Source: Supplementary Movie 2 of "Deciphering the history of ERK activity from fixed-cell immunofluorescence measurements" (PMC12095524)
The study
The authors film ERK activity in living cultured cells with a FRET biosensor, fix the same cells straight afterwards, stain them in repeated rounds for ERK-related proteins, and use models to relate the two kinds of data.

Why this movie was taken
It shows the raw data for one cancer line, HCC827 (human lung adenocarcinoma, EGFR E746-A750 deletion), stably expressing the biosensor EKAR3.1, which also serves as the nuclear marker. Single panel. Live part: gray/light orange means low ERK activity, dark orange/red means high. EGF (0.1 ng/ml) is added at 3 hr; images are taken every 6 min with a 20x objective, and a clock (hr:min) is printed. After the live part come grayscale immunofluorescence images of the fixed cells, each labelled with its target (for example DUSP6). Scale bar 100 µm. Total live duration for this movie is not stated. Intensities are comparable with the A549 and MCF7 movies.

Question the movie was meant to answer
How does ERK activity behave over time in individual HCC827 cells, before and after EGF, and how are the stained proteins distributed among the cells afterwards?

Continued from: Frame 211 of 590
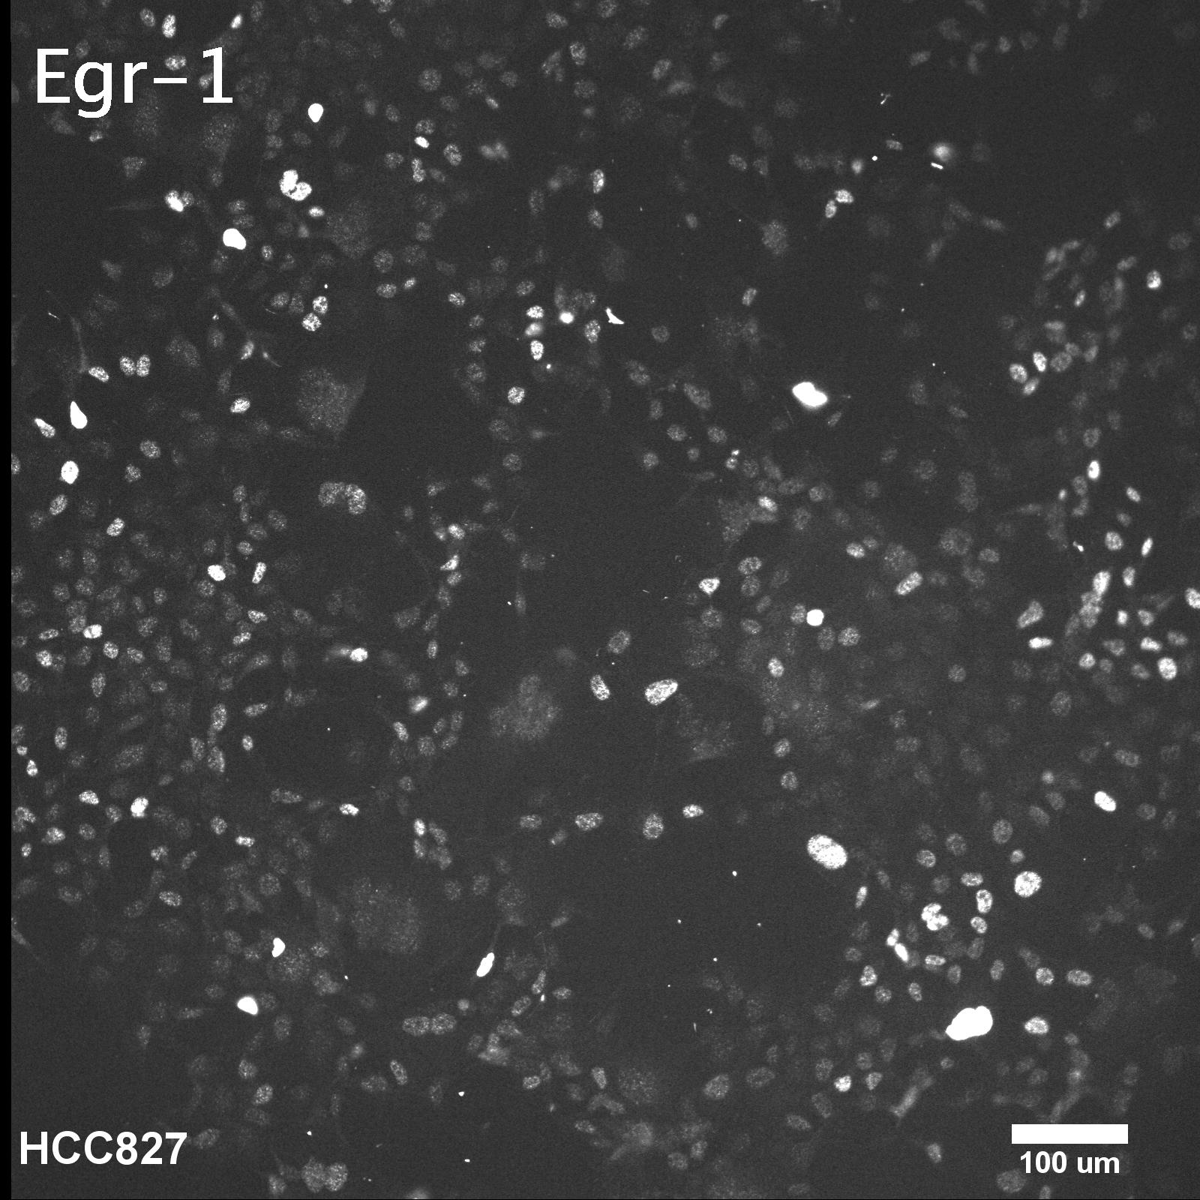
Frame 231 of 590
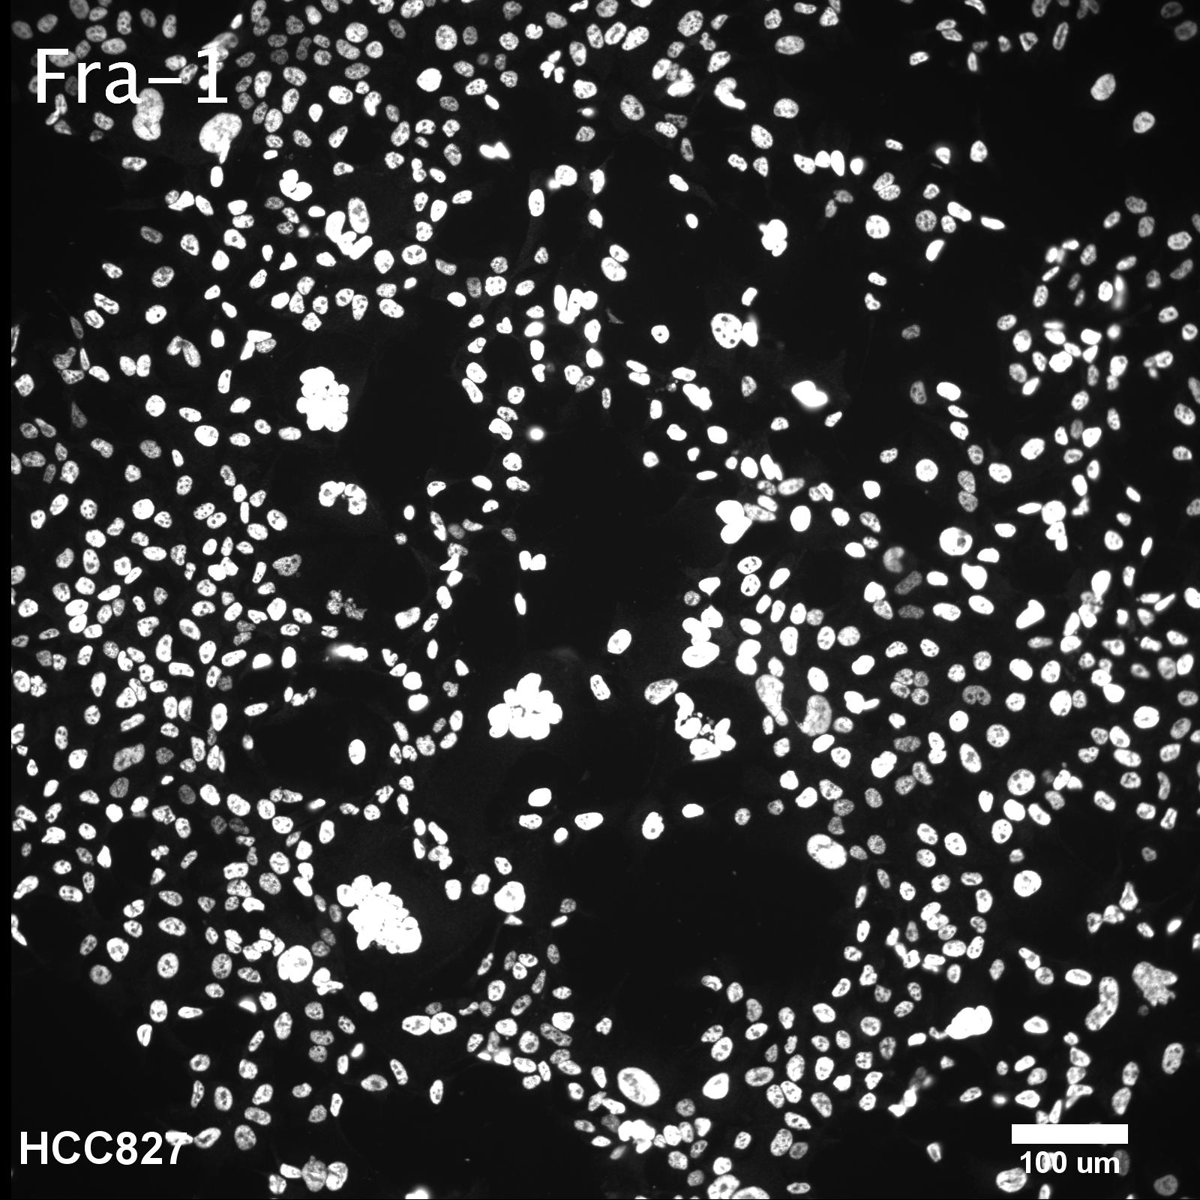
Fra-1 gives a longer memory of ERK than Egr-1. ERK both induces this AP-1 protein and, in other work, slows its degradation by phosphorylating it, so Fra-1 accumulates during sustained signalling. Nearly every nucleus is Fra-1 positive, including many with almost no Egr-1, although differences in antibody and display prevent comparing absolute amounts. The mutant receptor has probably kept Fra-1 high across the population, with nucleoli left as dark holes. Among about 100 nuclei followed for 12 hr, Fra-1 tracks the time spent in high ERK (rank correlation about 0.4), while Egr-1 hardly does.

The two markers rank some cells in opposite order. The central giant, high in ERK for hours but ordinary for Egr-1, is saturated for Fra-1, while its two small Egr-1-bright neighbours are more moderate. This fits Egr-1 adapting while Fra-1 persists, and makes simple dilution in a huge cell less likely, though thick, stacked lobes could exaggerate the signal. The large nuclei where the persistently low-ERK pair lay are no brighter than ordinary nuclei, unlike the giants, so size alone does not set Fra-1. The upper-left giant is also saturated although it read low for much of the last seven hours, suggesting that Fra-1 smooths over interruptions or that bulk adds to its signal.

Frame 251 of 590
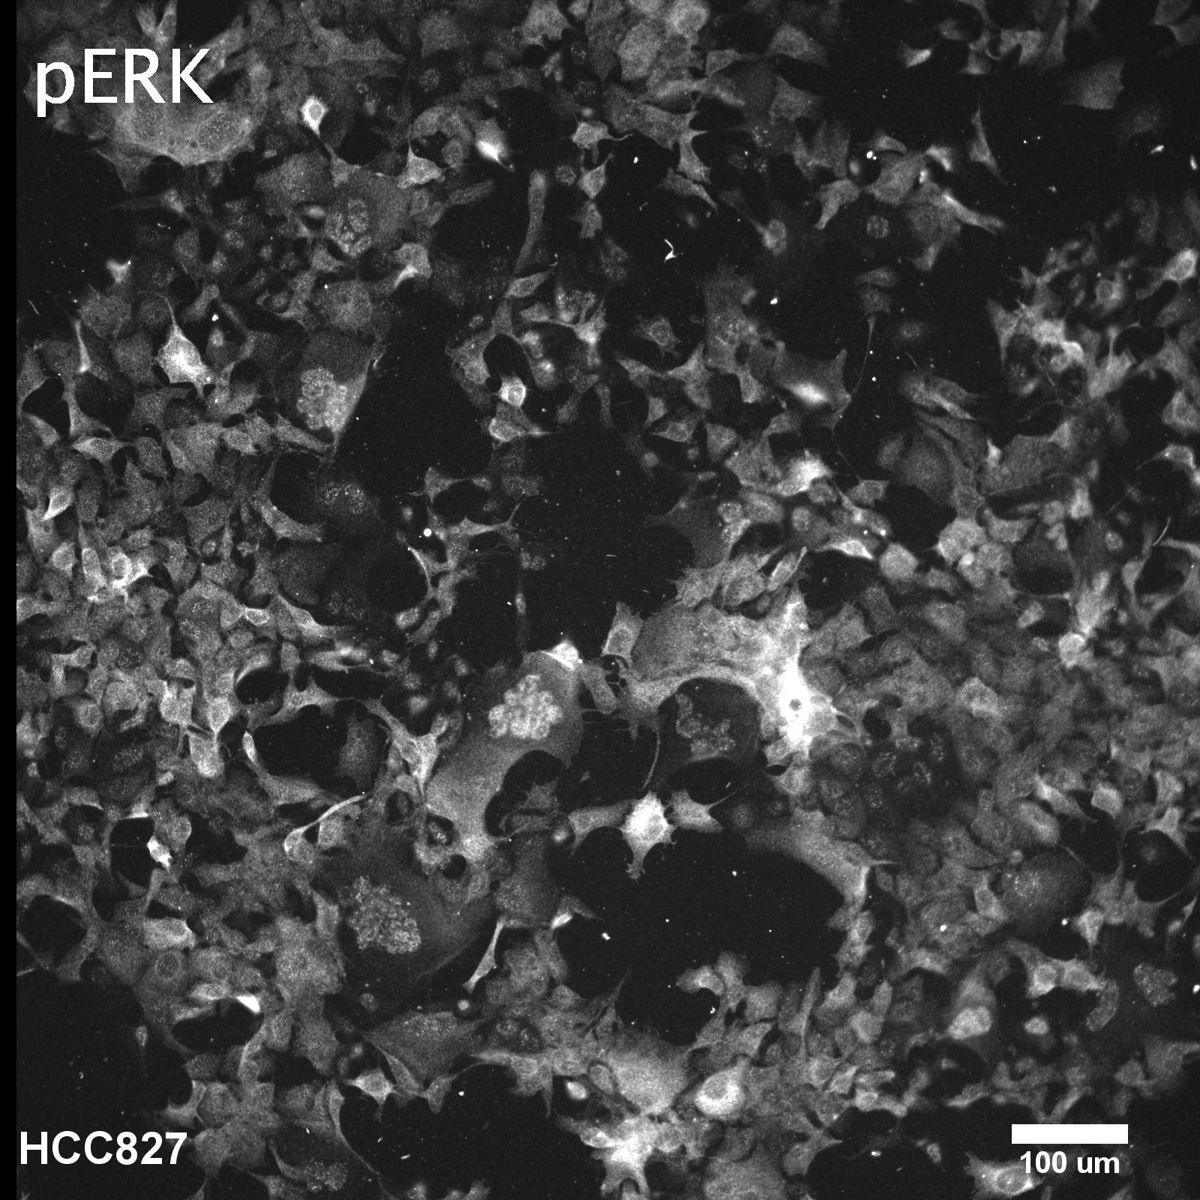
The stain now shows doubly phosphorylated ERK, the kinase's active form, so it gives a snapshot at fixation, whereas Fra-1 integrates over hours. Although nearly every nucleus is Fra-1 positive, pERK is graded and patchy: many cells are modest, and a scattered few are intense, often beside dim neighbours. Nuclei whose sensor was high in the last hour carry more pERK than those that were low (rank correlation about 0.45 over some 300 nuclei), so the two readouts agree on which cells are active. Mutant EGFR therefore does not hold all cells at one level, probably because feedback and receptor activity differ between them.

pERK fills cytoplasm as well as nuclei, revealing cell bodies. The central giant has brighter nuclear lobes than cytoplasm, fitting its long high-sensor record and suggesting active ERK is retained in the nucleus. The multilobed cell to its right is much dimmer despite strong Fra-1, consistent with memory outlasting current signalling. The brightest patch overlaps the area of the persistently low pair, so overlying cells or thickness prevent assigning it to them.

The central giant's cytoplasm fills only a broad strip, while the large gaps are mostly bare substrate.

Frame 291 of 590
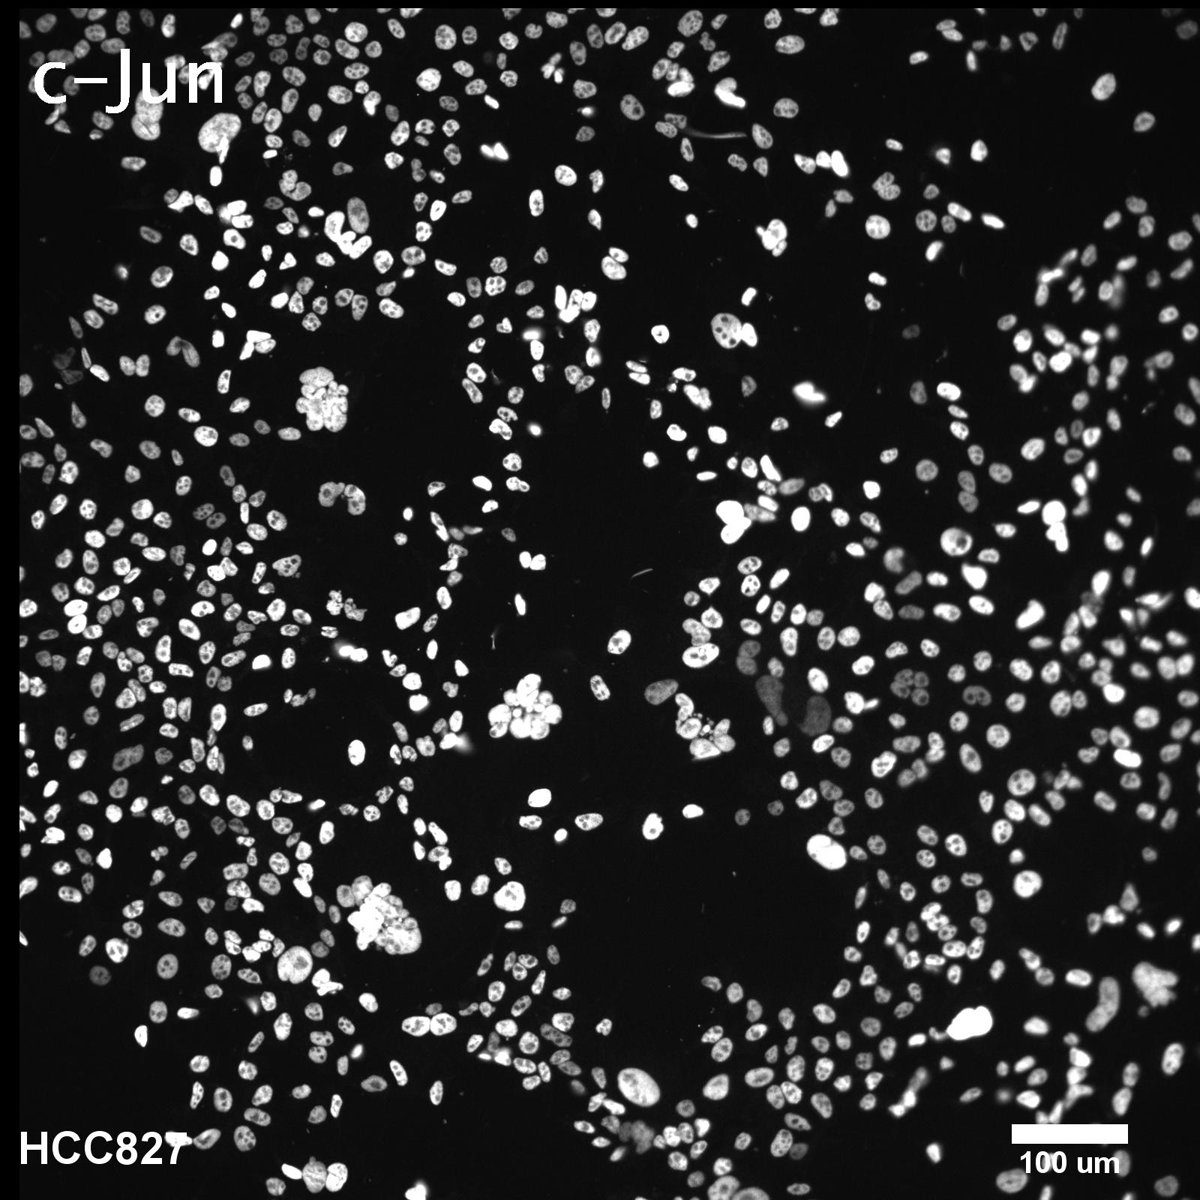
These are still the same fixed cells, now stained for two other outputs of EGFR. FOXO1 reports the PI3K-AKT branch: in other work, AKT phosphorylates it and keeps it out of the nucleus. In most cells FOXO1 is diffuse, without strong nuclear accumulation, so mutant EGFR is probably sustaining AKT fairly evenly while ERK remains patchy.

c-Jun, Fra-1's AP-1 partner, fills nearly every nucleus outside the nucleoli. ERK and JNK both raise it, and it can activate its own gene, which could hold it high after ERK falls. The central and lower-left giants, long high in ERK, are bright, but so is the upper-left giant, which read low for most of the live period. Two large nuclei at the site of the persistently low-ERK pair are among the dimmest few percent in the field, so size alone does not raise c-Jun. Across followed nuclei c-Jun rises only weakly with past ERK, less than Fra-1 does, although the two AP-1 proteins rise together.

FOXO1 is also brighter in the central giant's lobes and the intense pERK patch, so thickness or general antibody binding weakens my inference of nuclear pERK retention there. Over the population, however, FOXO1 barely follows the ERK sensor while pERK clearly does, so much of the pERK patchiness is real.

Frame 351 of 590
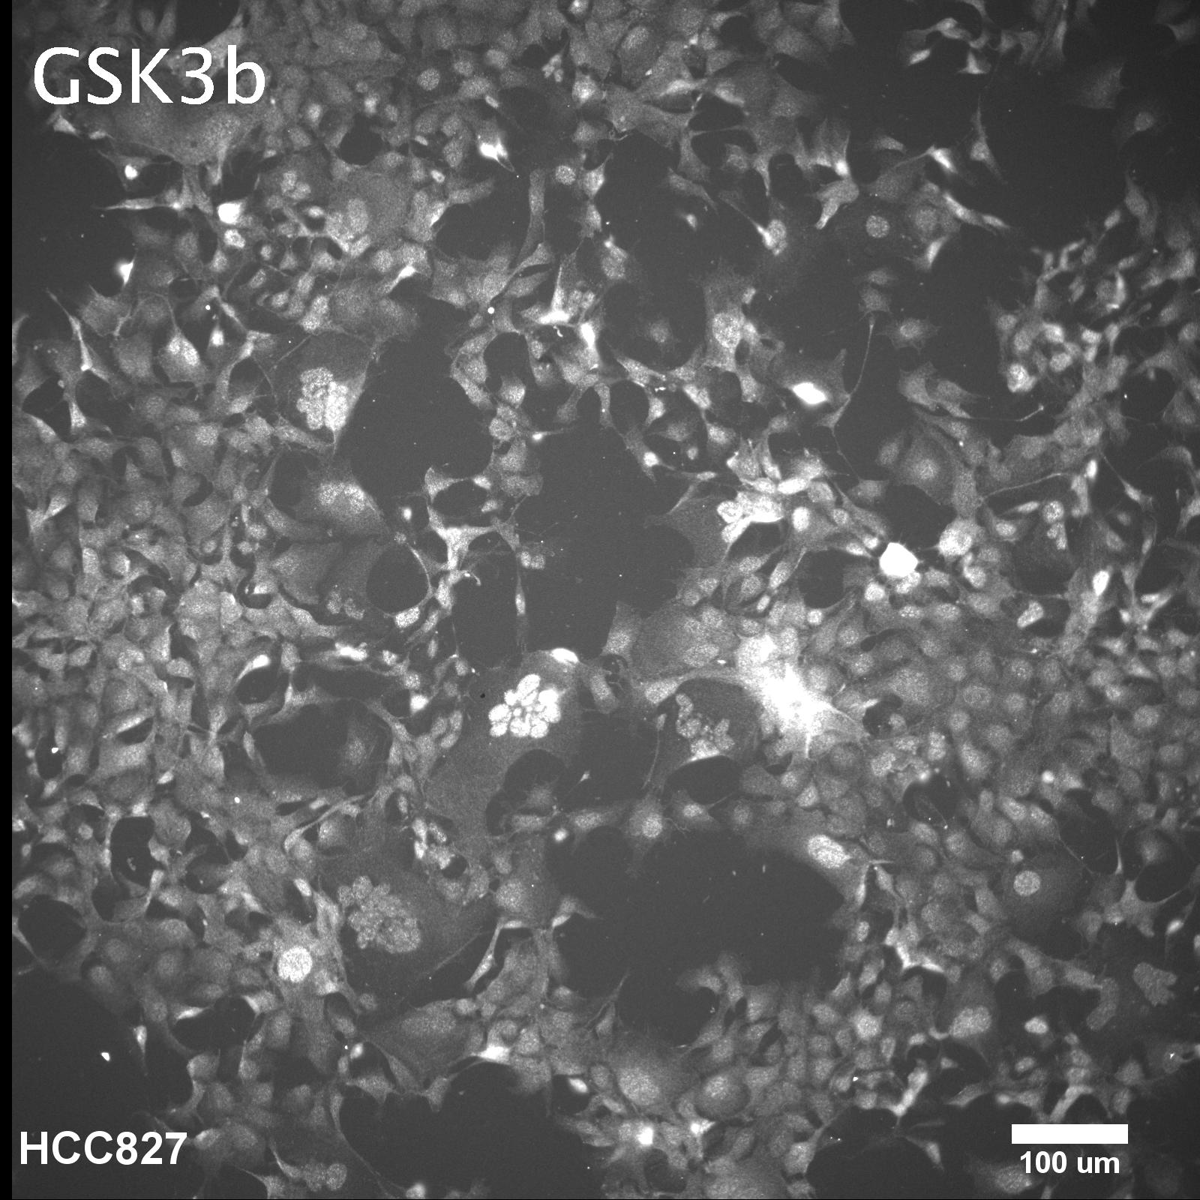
The fixed cells now reveal how unevenly ERK's effectors operate. Rsk-1, a kinase that ERK activates, is present in nearly all cells, so its supply probably doesn't explain why responses differ. c-Myc is far more selective: a minority of nuclei are intense beside faint neighbours. In other work, ERK stabilises this short-lived protein, while GSK3b promotes its degradation and AKT restrains GSK3b.

The central and lower-left giants are c-Myc-rich, fitting long spells of high ERK, but the lobed cell beneath the upper-left giant is brighter still despite modest c-Jun and hours of low ERK readings up to fixation, so c-Myc must follow other inputs too. GSK3b is widespread and very strong in the central giant's lobes, where c-Myc is also high. Its abundance therefore doesn't predict c-Myc loss; GSK3b may be inhibited there, but this stain doesn't report activity.

The intense pERK patch is also bright for Rsk-1 and GSK3b, further suggesting thick or overlapping cells rather than exceptional ERK activity.

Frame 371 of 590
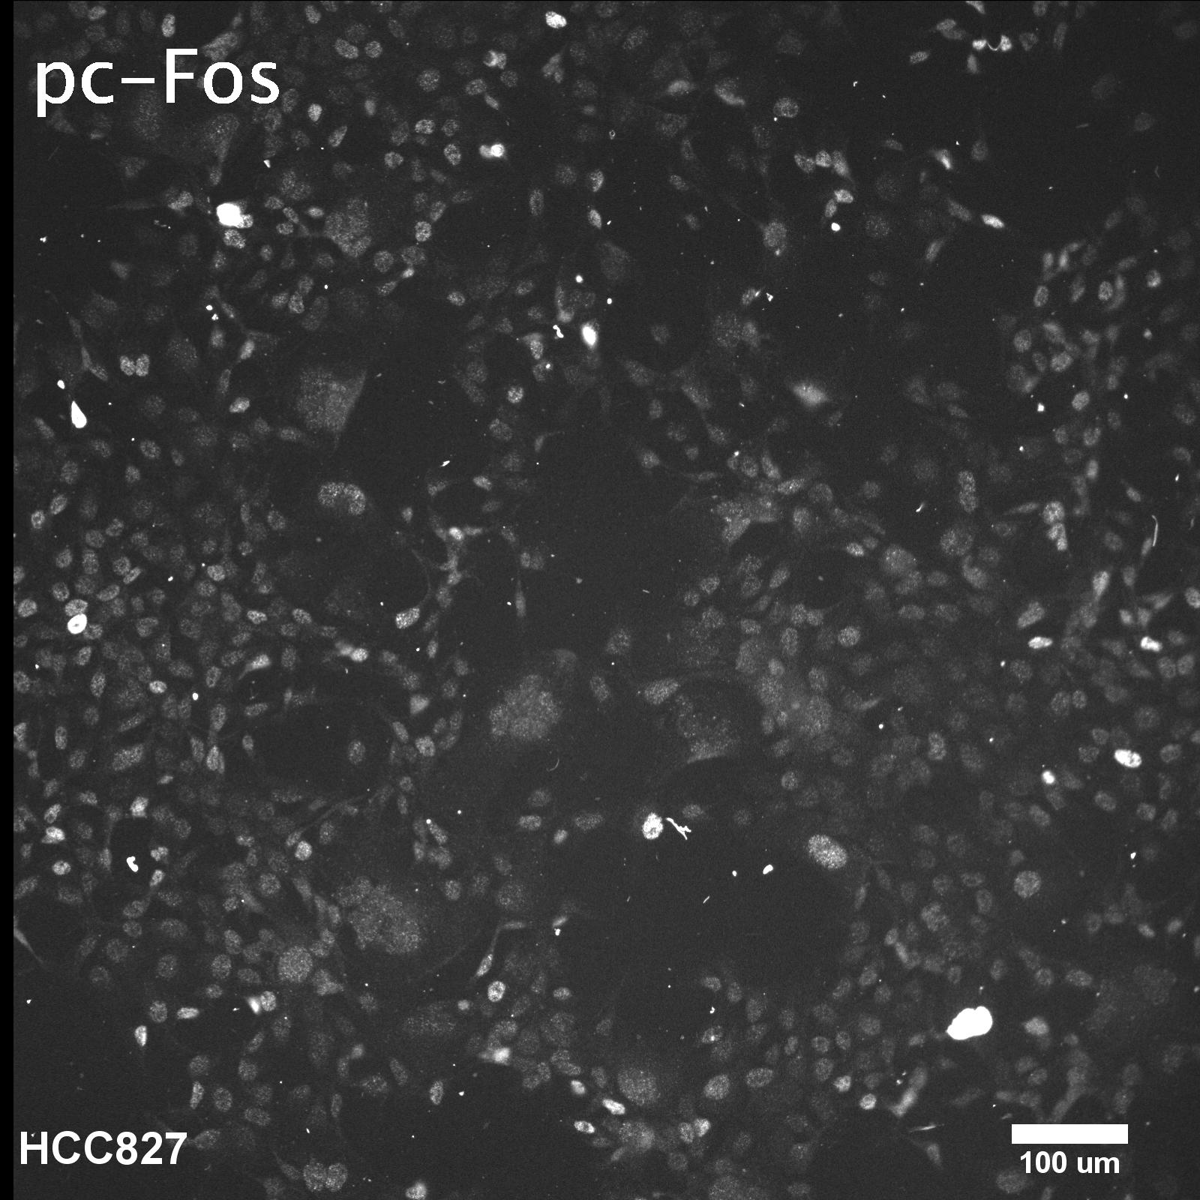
The fixed cells now show phosphorylated c-Fos (pc-Fos), an AP-1 partner of c-Jun. In other work, c-Fos is induced briefly as an immediate-early product and survives longer if ERK and RSK are still active to phosphorylate it. Here it is mostly nuclear and weak to moderate, with a stronger minority, so Rsk-1 being present in nearly all cells doesn't ensure strong pc-Fos. Feedback has probably lowered c-Fos synthesis under chronic mutant EGFR signalling, while longer-lived Fra-1 persists.

The central giant supports this: despite hours of high sensor readings and saturated Fra-1, its pc-Fos is modest and diffuse. The large nucleus beside the lower gap is brighter, as it was for Egr-1, and so is the c-Myc-rich lobed cell beneath the upper-left giant. A star-shaped cell on the upper edge of that gap, one of the most intense for pERK, has one of the brightest pc-Fos nuclei, as expected if ongoing ERK protects c-Fos. Across the field, pc-Fos rises and falls with Egr-1 (rank correlation about 0.6), so both seem to mark the same recently stimulated minority.

Stacked lobes evidently don't brighten every stain, so I leaned too heavily on thickness. Some small compact bodies are probably dying cells or antibody clumps, but the largest intense nucleus, toward the lower right, was also intense for Egr-1 and has ordinary, textured DNA, so its response looks genuine.

